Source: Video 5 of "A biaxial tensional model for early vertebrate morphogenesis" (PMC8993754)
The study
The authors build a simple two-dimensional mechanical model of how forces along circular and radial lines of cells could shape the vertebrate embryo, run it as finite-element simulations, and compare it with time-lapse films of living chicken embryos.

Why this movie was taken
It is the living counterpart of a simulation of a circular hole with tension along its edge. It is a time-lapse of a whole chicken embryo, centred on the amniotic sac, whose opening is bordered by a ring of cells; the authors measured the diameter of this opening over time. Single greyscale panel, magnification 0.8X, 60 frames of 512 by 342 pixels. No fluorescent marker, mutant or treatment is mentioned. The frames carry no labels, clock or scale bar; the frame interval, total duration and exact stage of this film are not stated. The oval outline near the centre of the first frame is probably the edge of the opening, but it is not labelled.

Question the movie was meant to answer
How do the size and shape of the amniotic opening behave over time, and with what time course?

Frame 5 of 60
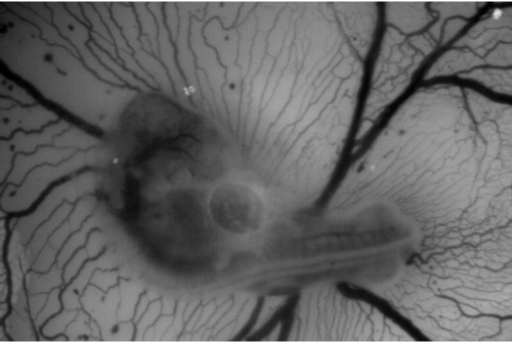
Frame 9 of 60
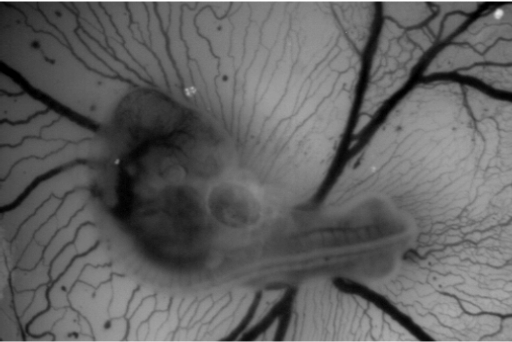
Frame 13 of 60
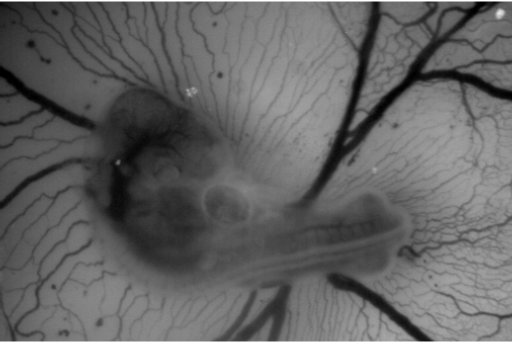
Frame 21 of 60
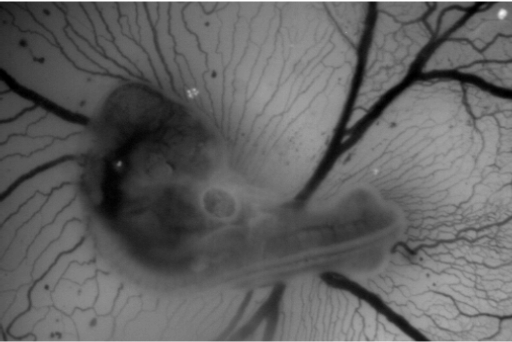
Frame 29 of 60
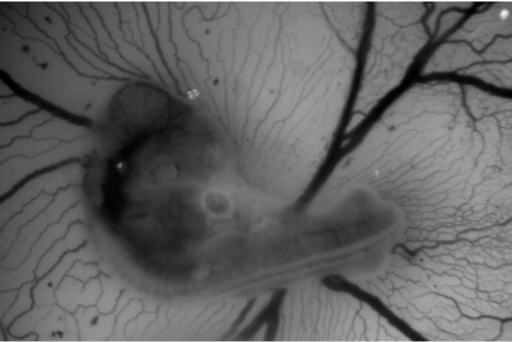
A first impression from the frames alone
Closure is one-sided and leaves a pale, creased tract behind the advancing edge. Seen: the tail-side edge advances farther than the head-side edge relative to the body. Pale creases become clear behind it around frames 14-24 and develop into a textured patch near the vitelline vessel base by frames 33-60. Inference: this tract could be a seam or gathered fold left as amniotic folds join along the long axis, so closure would combine a purse string with directional fusion. That could explain why the hole does not round up, which a uniformly tensed ring does not predict. The patch could instead be body-wall, gut or vessel-root tissue exposed by trunk rotation.

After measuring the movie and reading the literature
Amnion hole closes nearly evenly; patch unexplained
In one chick embryo the tail-side edge of the closing amnion hole seems to do nearly all the moving, but much of that is the embryo itself shifting, and the pale creased patch behind it cannot be shown to be a seam and moves partly with the trunk.

What could not be tested comes first. The film is unstained and has no depth, so the tissue identity of the patch, fusion, and force at the rim are all untested. A test for a continuous seam failed to discriminate: a bright path joined rim and patch in 37 of 37 frames, and so did a mirrored control.

The film, of one embryo, shows a bright-rimmed hole, which the authors call the amniotic opening, shrinking to a plug while the trunk rolls from a top view to a side view. In image coordinates the tail-side edge supplies 93% of the closing after frame 5. Much of that is the embryo sliding left. Relative to four body landmarks the tail share along the same axis is 66, 58, 56 and 42%; in three body frames that follow rotation it is 61, 59 and 50%. The authors' symmetric simulation, measured the same way, gives 50%. Early on (frames 5-25) the tail share exceeds one half in 8 of 8 landmark-axis combinations; after frame 25 in only 2 of 8. So there is a mild early bias in this embryo. Against this reading, bright specks lying over the embryo give 77-109%; if they sit on the amnion or chorion, closure is more one-sided than the landmarks suggest.

The hole is near round throughout (traced aspect 1.10 to 1.04; looser ellipse fit about 1.28 to 1.16), so the premise that it fails to round up is not upheld.

The patch is real, pale from frames 13-17 and convoluted by frames 37-60. It drops with the somites to within 3 px as the trunk rolls, but slides 14 px tailward along them. The gap to the rim grows from 25 to 53 px, half from the rim's advance, half from the patch's own movement. Trunk tissue at the vessel root fits best, but a membrane fold or a seam is not excluded.

The paper plots diameter only, and its Fig. 6b stills show the shift and patch without comment; the supplement adds nothing on this. PMC5566219 already reports that chick amniotic folds meet from opposite ends and leave a sero-amniotic connection on the right side. What is left as new is one embryo's mild early asymmetry. No other film opened shows a closing ring (32 being younger, head-only or simulated). The observation is partly right; the seam and directional-fusion reading is not supported.

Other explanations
A. Seam (sero-amniotic raphe) left by directional fusion: about 18%. For: such a connection is known on the right side of the embryo toward the hindlimb (PMC5566219); the patch is on the tail side of the hole; the early bias is in the right direction; the diagonal streak near frame 33. A widening gap to the rim does not by itself count against a seam, which should lengthen as the edge advances. Against: a dark gap on the direct line between rim and patch in frames 15-28 (kymographs), lump-like form, the patch's own tailward slide. The connectivity test did not discriminate.
B. Crumpled amnion or chorion under the pull of the ring: about 17%. For: texture grows with time and slides over the somites; the paper's contrast method (double-slit interference) makes transparent folds visible. Against: folds gathered by the ring should be drawn toward it; the patch moves away.
C. Faster tail fold or unequal rim force (edges only; compatible with any patch identity): about 25%. For: 8 of 8 and 3 of 3 landmark frames above one half in frames 5-25. Against: only 2 of 8 and 0 of 3 after frame 25; membrane and body are at different depths and the body rolls. Force is untested.
D. Focus, brightness or frame errors: under 5%; brightness steady, focus index drifts slowly 3.2 to 2.8, sideways jumps up to about 4 px.

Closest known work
Nearest: PMC5566219 (opened). In chick, the anterior and lateral folds grow over the head and meet the posterior fold above the right hindlimb, closing around HH18 and leaving a sero-amniotic connection on the right side, with labelled cells aligned along it. Same: directional folds and a seam-like remnant. Left over here: only rim positions over time for one embryo.
PMC3960272 (opened): four folds, posterior one growing in the opposite direction with an 18 h delay; no tracking of the final hole in the passages read.
PMC9574641 (opened): review; folds meet dorsally, cells align in concentric lines of tension.
PMC8126771 (opened): mouse hindbrain neuropore closes asymmetrically by purse string plus crawling and stays elongated, with comparable tension at both ends; another tissue, and the hole here is near round.
Tipping and Wilson 2011 (actin cable in chick amniogenesis): cited in PMC3960272; not returned by search, not opened.

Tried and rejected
First ellipse fits locked onto the wrong structure, discarded. Second fits loose in places, failed after frame 46; cross-check only. First multi-seed patch tracking crashed. A single seed jumped after frame 41, so four were used. Projecting uncorrected image coordinates on the rotating body axis gave 0.61, but the value depends on the coordinate origin, so it was replaced by midpoint frames. The seam connectivity test was uninformative because its mirrored control also passed (37 of 37). My earlier argument that the widening gap alone speaks against a seam was withdrawn: half of it is the rim's own advance.

